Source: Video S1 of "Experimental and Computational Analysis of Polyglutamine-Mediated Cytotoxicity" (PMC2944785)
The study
The authors use fluorescent reporters in living cultured cells, together with stochastic computer simulations, to study how an expanded polyglutamine protein, the proteasome, the stress kinase p38MAPK and reactive oxygen species relate to one another.

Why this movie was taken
It is the condition without added drugs, for comparison with drug-treated cultures. Human U87MG glioblastoma cells were transiently transfected with one construct encoding two proteins. HttQ103-YFP (yellow) is a huntingtin fragment with 103 glutamines. mRFPu (red) is a red fluorescent protein with a degradation signal; working proteasomes normally destroy it quickly, so more red indicates less proteasome activity. Brightfield (phase contrast, grey) shows all cells, including those with no visible fluorescence. The three channels are merged in a single panel. 10x objective, one image every 10 min for about 24 h, starting 24 h after transfection. No clock or scale bar is visible in the two frames checked.

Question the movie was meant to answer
How do the distribution of the yellow protein, the red reporter level and the appearance of individual cells behave over the recording, and how do they relate in time?

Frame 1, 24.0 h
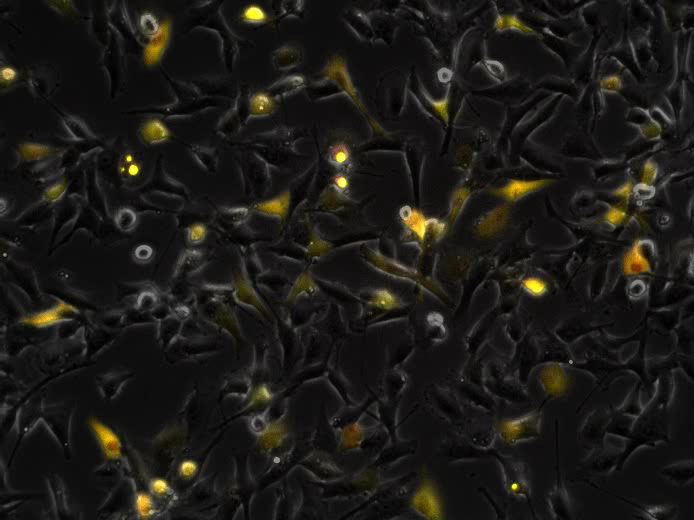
The U87MG glioblastoma cells here carry, in a transfected minority, a contest between making an aggregation-prone protein and disposing of it. HttQ103-YFP starts as soluble protein spread through the cell; from other work, expanded polyglutamine can nucleate and then draw soluble protein rapidly into a dense inclusion. Proteasomes normally clear mRFPu soon after synthesis, so its accumulation suggests that degradation is failing to keep up, although stronger expression of the construct could also raise it. The recording can test whether mRFPu rises before or after inclusions form, and how each relates to cell death.

At 24 h after transfection the population is already out of step. Most expressing cells still hold diffuse HttQ103-YFP, which fills their bodies and tapered processes, while a few have packed it into compact, intense foci; one cell has several, with little diffuse signal left around them. mRFPu varies independently of this stage: some cells without inclusions already show it strongly, in places over a rounded, probably nuclear region, and two rounded neighbours show it beside their inclusions. Most non-fluorescent cells are spread and attached, but some are round and phase-bright, either dividing or dying, so rounding alone cannot be blamed on HttQ103. One frame cannot give the order of events.

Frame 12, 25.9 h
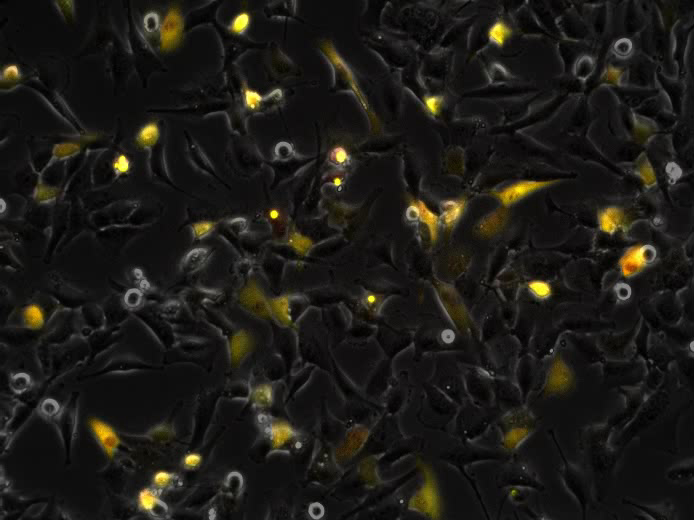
Two cells now convert soluble HttQ103-YFP into inclusions, and the switch is abrupt. In one cell near the centre, which held diffuse protein until 24.7 h, a small focus appears at 25.0 h; by about 25.5 h the focus is intense and the cytoplasm nearly empty of YFP. A second cell does much the same between about 25.2 and 25.5 h. Growth by capture of existing soluble protein explains this better than new synthesis, because the diffuse pool drains as the focus brightens.

The first cell keeps a faint mRFPu signal outside its inclusion. It already looked orange beforehand, so the loss of overlapping YFP probably unmasks reporter that was there rather than marking a new rise. The second shows no obvious mRFPu, so inclusion formation does not require a visible build-up. The several foci in the cell noted earlier gather into a tight cluster, probably by transport or contact. Neither newly converted cell visibly dies yet.

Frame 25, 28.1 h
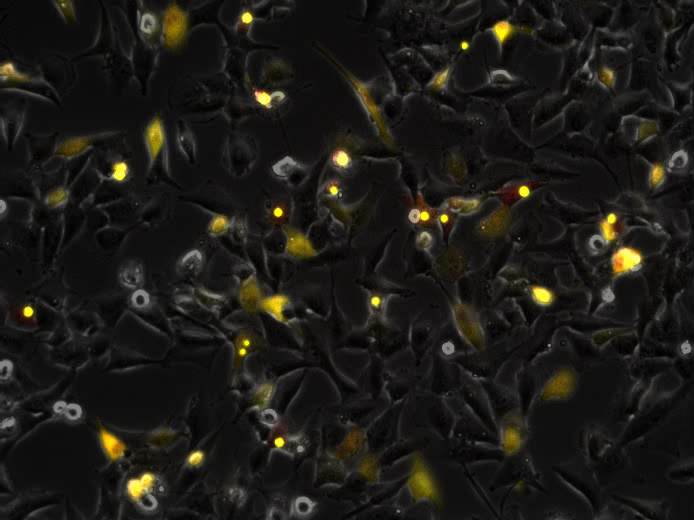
Inclusion formation is now spreading through the expressing cells one at a time, so each cell seems to wait a variable period and then convert quickly, as expected if nucleation is the rare step. At least six more cells convert. The clearest, a spindle-shaped cell, holds diffuse HttQ103-YFP at 27.1 h, shows a small focus at 27.3 h and is almost drained into one large inclusion by 27.4-27.6 h. Two adjacent cells left of it convert more than an hour apart, despite sharing the same surroundings. Conversion is not always complete: one cell at the right gains a focus by 26.2 h yet still has diffuse protein beside it at 28.1 h, and another forms two foci, suggesting separate nucleation sites.

mRFPu becomes visible in the spindle cell's body as YFP leaves, but this is unmasking: the reporter signal in excess of YFP is about the same just before and just after the collapse, so no burst of proteasome failure accompanies inclusion formation. The cell stays spread and attached, and the earlier mRFPu-poor converter also persists, so an inclusion is not promptly lethal.

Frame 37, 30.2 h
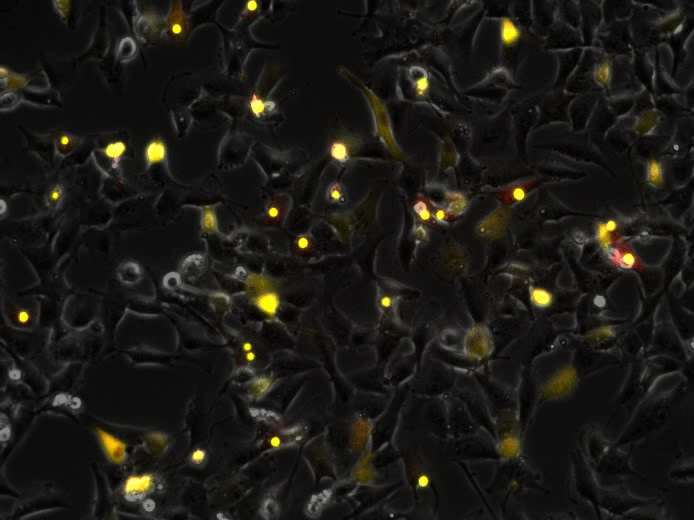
Nucleation continues to strike cells individually, and at least five more pack diffuse HttQ103-YFP into inclusions. Near the centre, one cell gains a small focus by 28.8 h and is almost drained by 29.1 h; a lower cell does the same between 28.5 and 28.8 h. The orange cell at the top stays diffuse until 29.8 h, then has a compact inclusion by 30.2 h. Several expressing cells still wait.

The strongest mRFPu change is in the bright cell at the far right: reporter stands out beside its dense YFP by 28.5 h, and the body is strongly mRFPu-positive at 30.2 h. Unmasking probably contributes, but real accumulation afterward is possible.

Two bright cells instead round up or contract as their YFP intensifies, so concentration in a smaller body could mimic aggregation. Earlier inclusion-bearing cells mostly persist. Meanwhile, a round cell without visible YFP near the bottom becomes irregular and bleb-like by 29.8 h, probably dying, so some death appears independent of detectable HttQ103.

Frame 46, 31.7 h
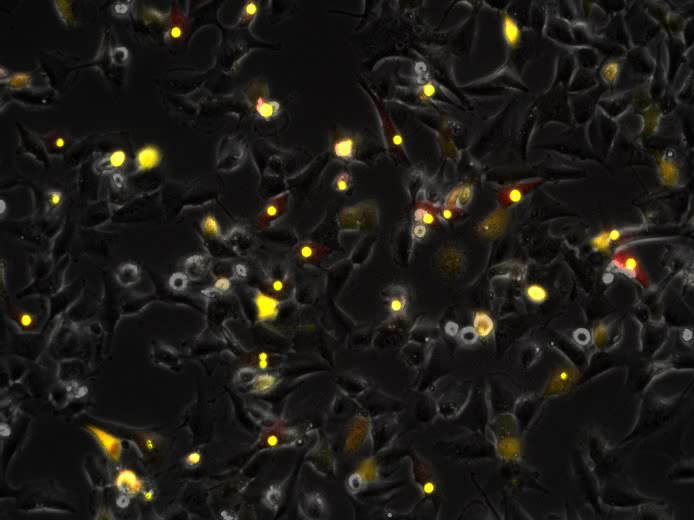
Soluble HttQ103-YFP keeps collapsing into inclusions, and four more cells show how much the pace varies. The long spindle cell above centre gains a small focus by 30.7 h and is largely drained by 31.2 h; mRFPu emerges along its process as YFP leaves, again consistent with unmasking. A cell beside the very bright central one gains a focus by 30.5 h and drains soon after. Another at lower right has a focus by 31.5 h but stays diffuse at 31.7 h, while one at lower left forms several small foci, probably separate nucleation events.

mRFPu is now climbing in some central cells whose YFP was packed away hours ago. Summed over the body, the reporter in the spindle-shaped cell near the upper centre has risen by about a quarter since its collapse, with no YFP left to unmask and no gain that shape change would explain. Proteasomes are probably falling behind after inclusion formation in these cells; the converter near the top does not show the rise, so it is not automatic.

One diffuse cell right of centre, elongated until 31.2 h, is abruptly round at 31.4 h with no distinct inclusion. Whether it is dividing, dying or only contracting is unresolved, but rounding evidently does not require a visible inclusion.

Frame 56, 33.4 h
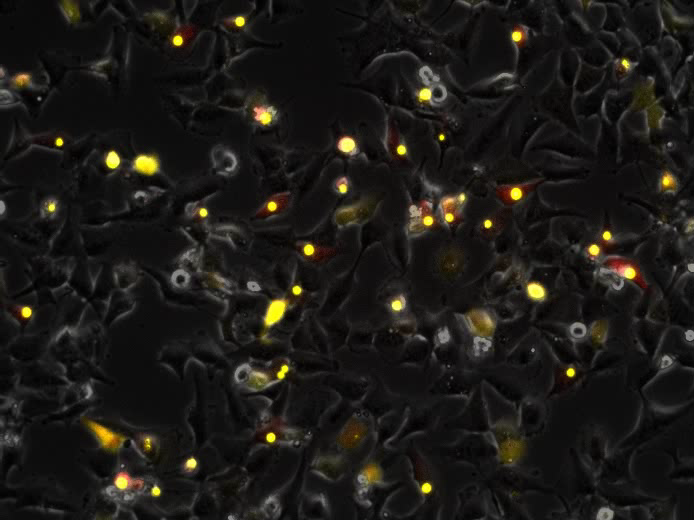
Nucleation keeps striking cells independently, with about six more diffuse cells forming inclusions. The bright elongated cell near the top right collapses its HttQ103-YFP into one inclusion between 31.7 and 32.1 h, exposing mRFPu beside it. A cell right of centre takes longer: its small focus at 32.1 h has nearly drained the body by 32.6 h. The lower-right cell that had a focus but remained diffuse also drains, so that state was a stage of capture. By contrast, the very bright cell left of centre becomes spindle-shaped without a distinct inclusion, suggesting that expression level alone does not set the wait, unless saturation hides one.

The diffuse cell right of centre that rounded at 31.4 h relaxes from about 32.0 h as one undivided cell, with its YFP still soluble. Its rounding was therefore a reversible contraction, neither a completed division nor death.

At lower left, a bright rounded cell becomes irregular and bleb-like, with mRFPu visible beside its compact YFP from about 32.6 h; it is probably dying, and whether the reporter rose or was unmasked is unclear. The long spindle cell's process shortens hours after its inclusion formed, perhaps through stress or ordinary migration.

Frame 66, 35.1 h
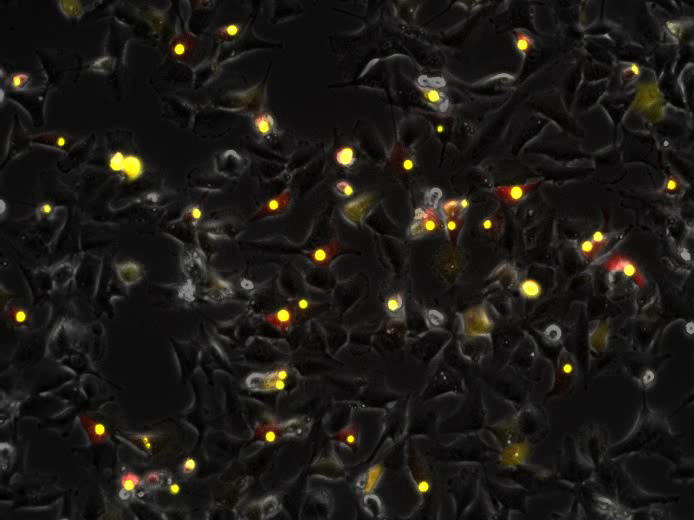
The very bright spindle-shaped cell left of centre finally nucleates, and its HttQ103-YFP collapses faster than in most cells. YFP fills the body and tail at 33.8 h, yet one inclusion has captured most of it by 33.9 h. This large soluble pool argues against my suggestion that saturation was hiding a completed inclusion. Abundant protein probably speeds capture once a seed exists, even though this cell waited long for one. mRFPu appears as YFP leaves, which again fits unmasking; the cell then shortens but survives to 35.1 h.

Two orange cells below also convert. The lower-central one has a tiny focus by 33.8 h, and the lower-left one holds an inclusion by 34.3 h, leaving mRFPu-positive bodies. Several dimmer cells remain diffuse, as concentration-dependent nucleation would predict, though chance also fits.

Left of centre, a round cell without visible YFP becomes irregular and bleb-like by 34.6 h, probably dying, so background death continues without detectable HttQ103.

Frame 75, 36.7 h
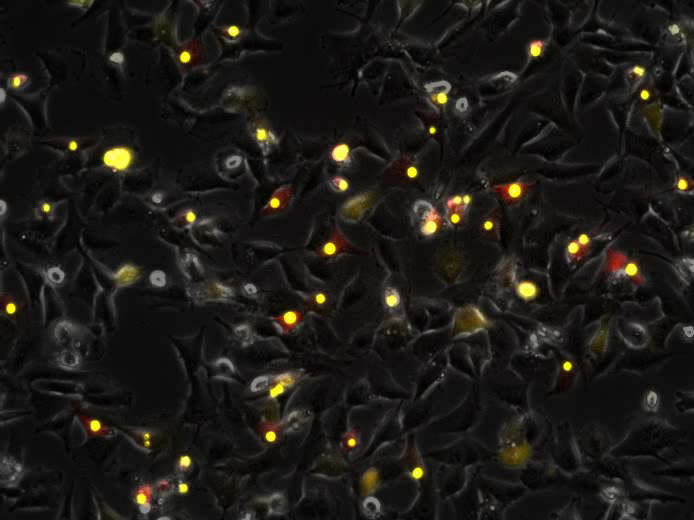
HttQ103-YFP nucleation becomes rarer, with one clear new conversion. At upper right two diffuse cells lie against each other along a straight boundary. The upper one gains a small focus at 35.7 h and has drained into it by 36.0-36.3 h, while its neighbour keeps its soluble YFP undiminished. Capture therefore stops at the cell border, as expected if a seed consumes only the protein of its own cell. The brightest soluble pools have mostly been consumed; the remaining diffuse cells near the centre and lower right are mostly dim and probably nucleate more slowly, though this short lull could be chance.

High mRFPu does not predict prompt death: the far-right cell keeps a strongly positive body beside its inclusion. In contrast, an inclusion-bearing cell above left of centre loses most of its surrounding mRFPu between 35.1 and 36.0 h while its YFP persists. Leakage through a failing membrane could release soluble reporter but retain the aggregate; restored degradation is also possible.

The bleb-like YFP-negative cell left of centre gathers into a small, lumpy round body by about 36 h. A detached corpse could look like this, but its death is now less certain.

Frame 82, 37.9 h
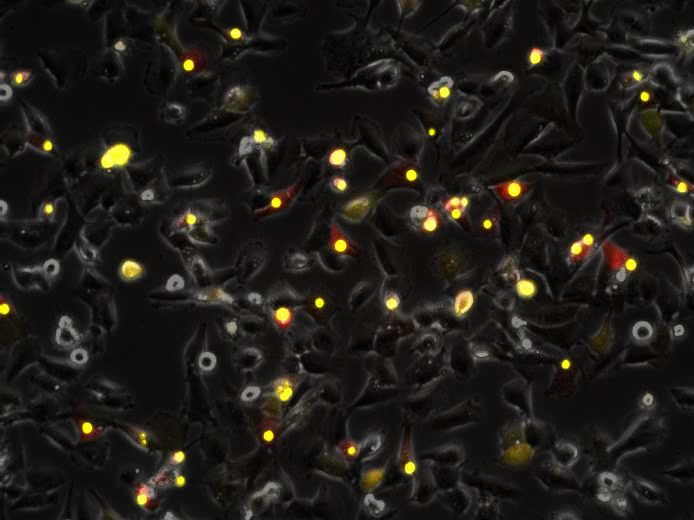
HttQ103-YFP nucleation has nearly paused, with no clear new inclusion, and the main change is now in cell shape. Two cells still holding diffuse YFP round up abruptly: the one right of centre, which also carries mRFPu, is spread at 37.4 h and phase-bright by 37.5 h, and another at left follows by 37.7 h. Neither has a distinct inclusion, so their rounding does not depend on a visible one. The first of them had already rounded once, at 31.4 h, and flattened again undivided, so a further reversible contraction is possible beside division and death. Several YFP-negative cells round in the same interval. The brighter fluorescence is probably the same protein in a more compact body.

The mRFPu-positive cell below left of centre contracts around its old inclusion between 37.0 and 37.7 h, and its reporter looks more intense. Summed over the body it does not rise, so this is concentration rather than further loss of proteasome activity; whether the cell is dying is unclear.

Most other inclusion-bearing, mRFPu-positive cells stay attached. One at far left shifts its inclusion and body noticeably, probably by migrating, so a large aggregate need not abolish motility.

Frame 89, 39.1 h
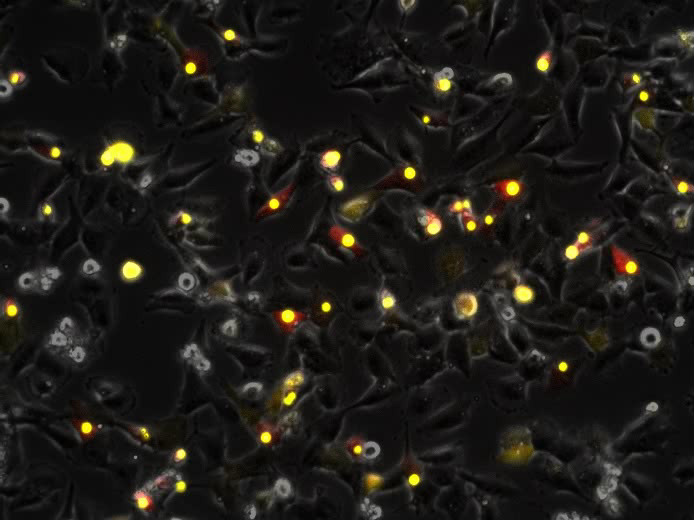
HttQ103-YFP nucleation stays nearly stalled, with no clear new inclusion, while expressing cells reveal different fates after rounding. The orange diffuse cell right of centre, round since 37.5 h, turns granular and uneven without producing two daughters. Death is now more likely than division, and still no distinct inclusion precedes it. The other rounded YFP cell at left becomes smoother and brighter, probably through compaction, so its fate stays open.

By contrast, the mRFPu-positive cell below left of centre spreads again, with reporter extending on both sides of its inclusion by 39.1 h. Its earlier contraction was therefore reversible and need not have been a step toward death. The mRFPu-positive cells left of centre and at far right draw in around their inclusions; their stronger reporter partly reflects a more compact body.

Several dim cells remain diffuse. A YFP-negative round cell at lower left breaks into bleb-like lobes by 38.7 h, adding to death without detectable HttQ103.

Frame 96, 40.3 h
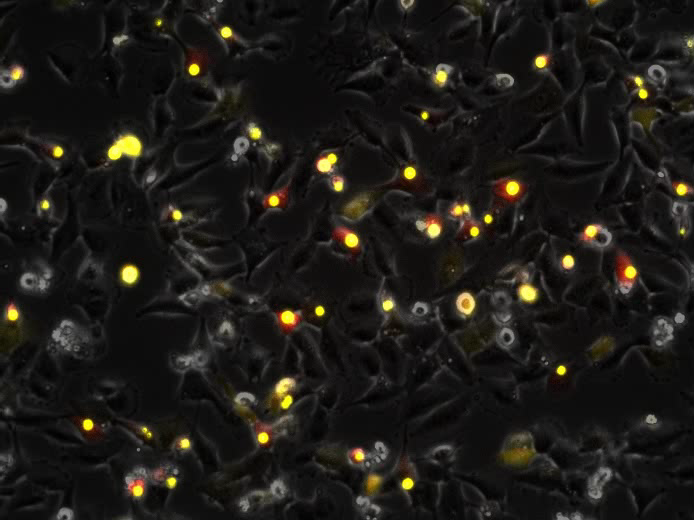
HttQ103-YFP nucleation has not stopped: a dim pool near the top left, diffuse at 39.1 h, condenses into a small focus by 39.9 h. At the right edge, a faint cell also shows a tiny focus by then, though shrinkage could contribute. Such late, small inclusions fit slow nucleation at low concentration, with little soluble protein available for growth.

The mRFPu-positive spindle cell left of centre draws in its ends between 39.4 and 39.8 h while its inclusion barely changes. Cell shape is therefore still changing long after aggregation, perhaps through stress or migration.

The orange rounded cell looks smooth and ring-like again by 40.3 h, so its granularity was weak evidence of death. It is still undivided nearly three hours after rounding, which suggests arrest or slow death. Among YFP-negative round cells, one at left flattens by 39.8 h while a large one at right becomes lobed and bleb-like, probably dying; rounding alone does not predict fate.

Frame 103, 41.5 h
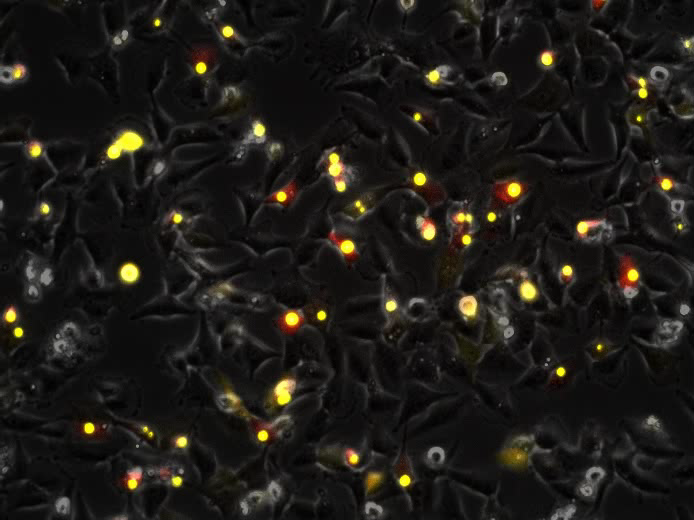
HttQ103-YFP nucleation resumes, now in cells with little soluble protein. Four dim cells that had stayed diffuse convert close together. At the left edge, a focus appears at 40.8-41.0 h and has consumed the diffuse pool by about 41.3 h. By 41.1 h, small foci appear in the cell near the centre, at upper right and at lower right; the last two are largely drained by 41.5 h. The one at upper right lies against the cell that converted at 35.7 h, so neighbours in the same surroundings waited more than five hours apart. The near-stall of the preceding hours was a lull, not exhaustion of cells able to nucleate, and the clustering could be chance.

The central cell forms two separate foci and keeps diffuse YFP around them, probably because two seeds arose and capture is unfinished. The new inclusions are small, consistent with limited soluble protein, and none of these cells shows an obvious mRFPu rise, so visible reporter build-up is again not required.

At the top edge, a cell holding both signals turns mRFPu-dominant, perhaps unmasked by an inclusion outside the field. The rounded cell right of centre remains undivided after four hours, making normal mitosis less likely.

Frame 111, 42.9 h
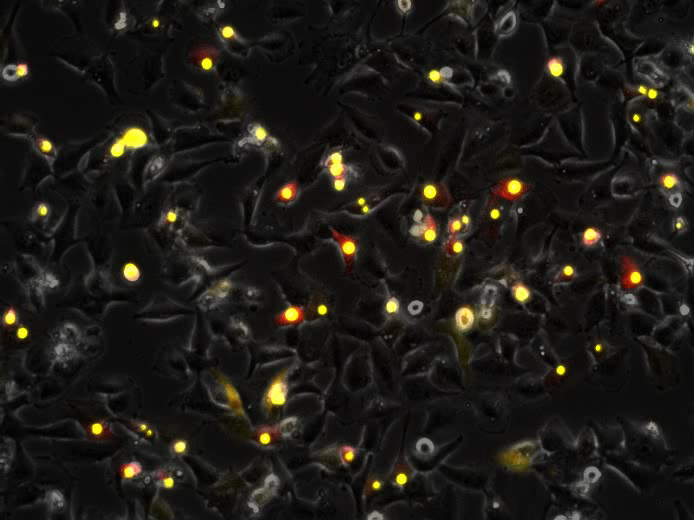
Two bright soluble pools now collapse, so late HttQ103-YFP nucleation is not confined to dim cells. The compact, bright cell right of centre, diffuse since 24.0 h, condenses into one inclusion between 42.5 and 42.9 h, uncovering mRFPu beside it; such a long wait with so much protein argues that concentration alone does not time nucleation. The rounded YFP cell at left does the same between 41.5 and 42.0 h, its soft-edged pool shrinking to a sharp inclusion with mRFPu at its rim, so a rounded cell can still complete capture. A diffuse cell near the bottom centre still fills its body at 42.3 h and has a small inclusion with little soluble protein by 42.7 h.

Right of centre, an mRFPu-positive cell pulls its extended body in around an old inclusion from about 42.0 h and is rounded by 42.2 h; compaction could account for its stronger signal. Near the centre, pale lobes appear beside another inclusion-bearing, mRFPu-positive cell at 42.2 h. A pale round body without YFP has lain against this cell for most of the recording, so the lobes may belong to the neighbour and its death is not established.

Other mRFPu-positive cells stay attached, so reporter level still does not set the timing. The rounded cell right of centre that carries both signals remains undivided after more than five hours, favouring arrest or slow death.

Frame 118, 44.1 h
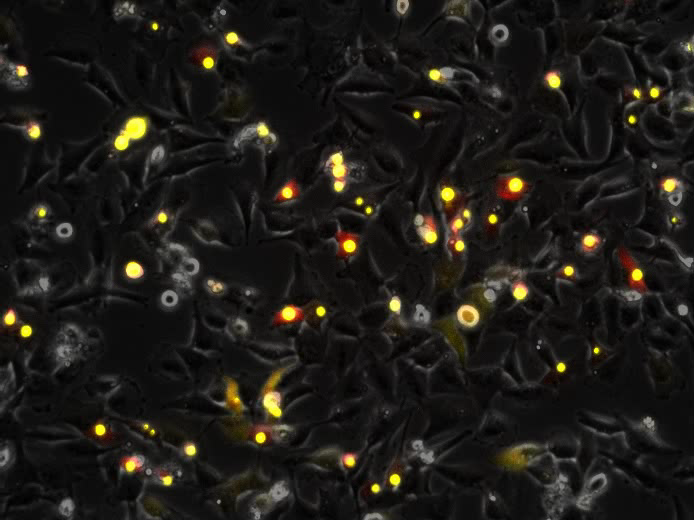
A cell that still holds soluble HttQ103-YFP now appears to die without ever forming a visible inclusion. This dim, diffuse cell left of centre draws into a compact oval by 43.5 h, then breaks into several small lobes at 44.1 h, as in apoptotic fragmentation. It is stronger evidence than rounding alone that death need not follow a visible inclusion. Oligomers too small to resolve or unrelated death could explain it, since YFP-negative cells also break down.

Nucleation continues too. A tapered cell at lower left, hardly visible in YFP before about 38 h, has brightened roughly threefold since 40 h and shows a small focus at 44.1 h with soluble protein still around it. Here the soluble pool visibly built up before a seed appeared, so some late inclusions follow late accumulation rather than a long wait. Near the centre, faint granular YFP also gathers beside an existing large inclusion from about 43.5 h.

Among mRFPu-positive cells, the one left of centre pulls in its tail by 43.5 h while the far-right one elongates, so high reporter still does not fix fate. Several YFP-negative neighbours round abruptly and stay smooth, which fits mitotic entry but is unproven. The rounded cell right of centre remains undivided after more than six hours.

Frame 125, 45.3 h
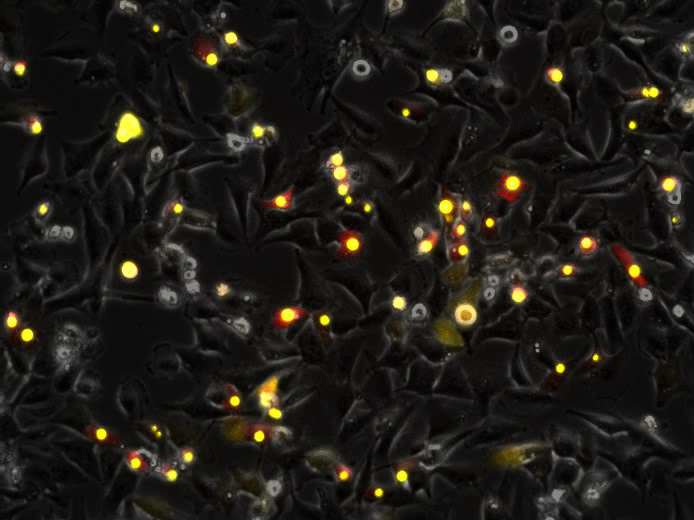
HttQ103-YFP capture finishes quickly in the tapered cell at lower left. The small focus of 44.1 h is one compact inclusion at 44.2 h, and the body, which had been filling with soluble YFP for about six hours, now shows only dim mRFPu. As the reporter appears within one imaging step, unmasking explains it better than newly failing proteasomes. It stays dim to 45.3 h, so no marked build-up follows. No other diffuse cell clearly converts, but the granular YFP beside the large central inclusion brightens into an uneven patch, as if protein is aggregating anew in a cell that already holds an inclusion.

A YFP-negative cell at far left, smooth and round until 45.1 h, splits into two similar round bodies by 45.3 h, most likely completing mitosis. This supports mitotic entry as the cause of some of the abrupt rounding. The rounded cell right of centre, by contrast, is still undivided nearly eight hours after rounding, so arrest or slow death remains more likely there.

The fragmented cell left of centre condenses into a small clump without respreading, which strengthens the case for death without a visible inclusion. Most mRFPu-positive cells remain attached around stable inclusions.

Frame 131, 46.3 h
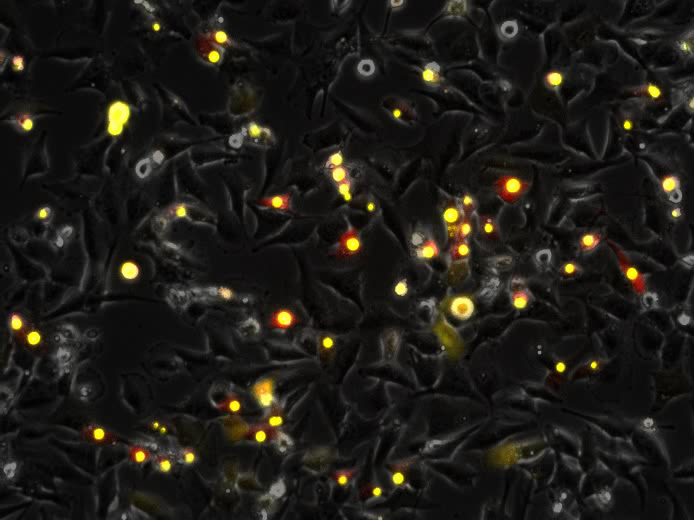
HttQ103-YFP is aggregating again in a cell that already carries a large inclusion. Near the centre, the granular patch beside that inclusion resolves into several small, separate foci by 46.1-46.3 h, while mRFPu fills the surrounding body. Continued synthesis that the first inclusion no longer captures could seed them; pieces shed from the inclusion, vesicles loaded with YFP, or foci in a closely apposed neighbour are also possible. No diffuse cell clearly converts, and the dim pools near the centre and lower right persist.

At far upper right, two foci side by side until 45.9 h look like one by 46.3 h as the cell body compacts. Transport or contraction could have brought them together, though overlap can mimic fusion. The mRFPu-positive cell below left of centre pulls in its extensions and is rounded around its inclusion by 46.3 h. It recovered from a similar contraction hours ago, so this need not mean death. To its right, an inclusion-bearing cell shifts steadily downward as its tail shortens, probably migrating.

Left of the centre, a YFP-negative neighbour rounds by 45.8 h and stays smooth, which fits mitotic entry. The pair from the recent division becomes less phase-bright, perhaps respreading. The rounded cell right of centre remains undivided after almost nine hours, still favouring arrest or slow death.

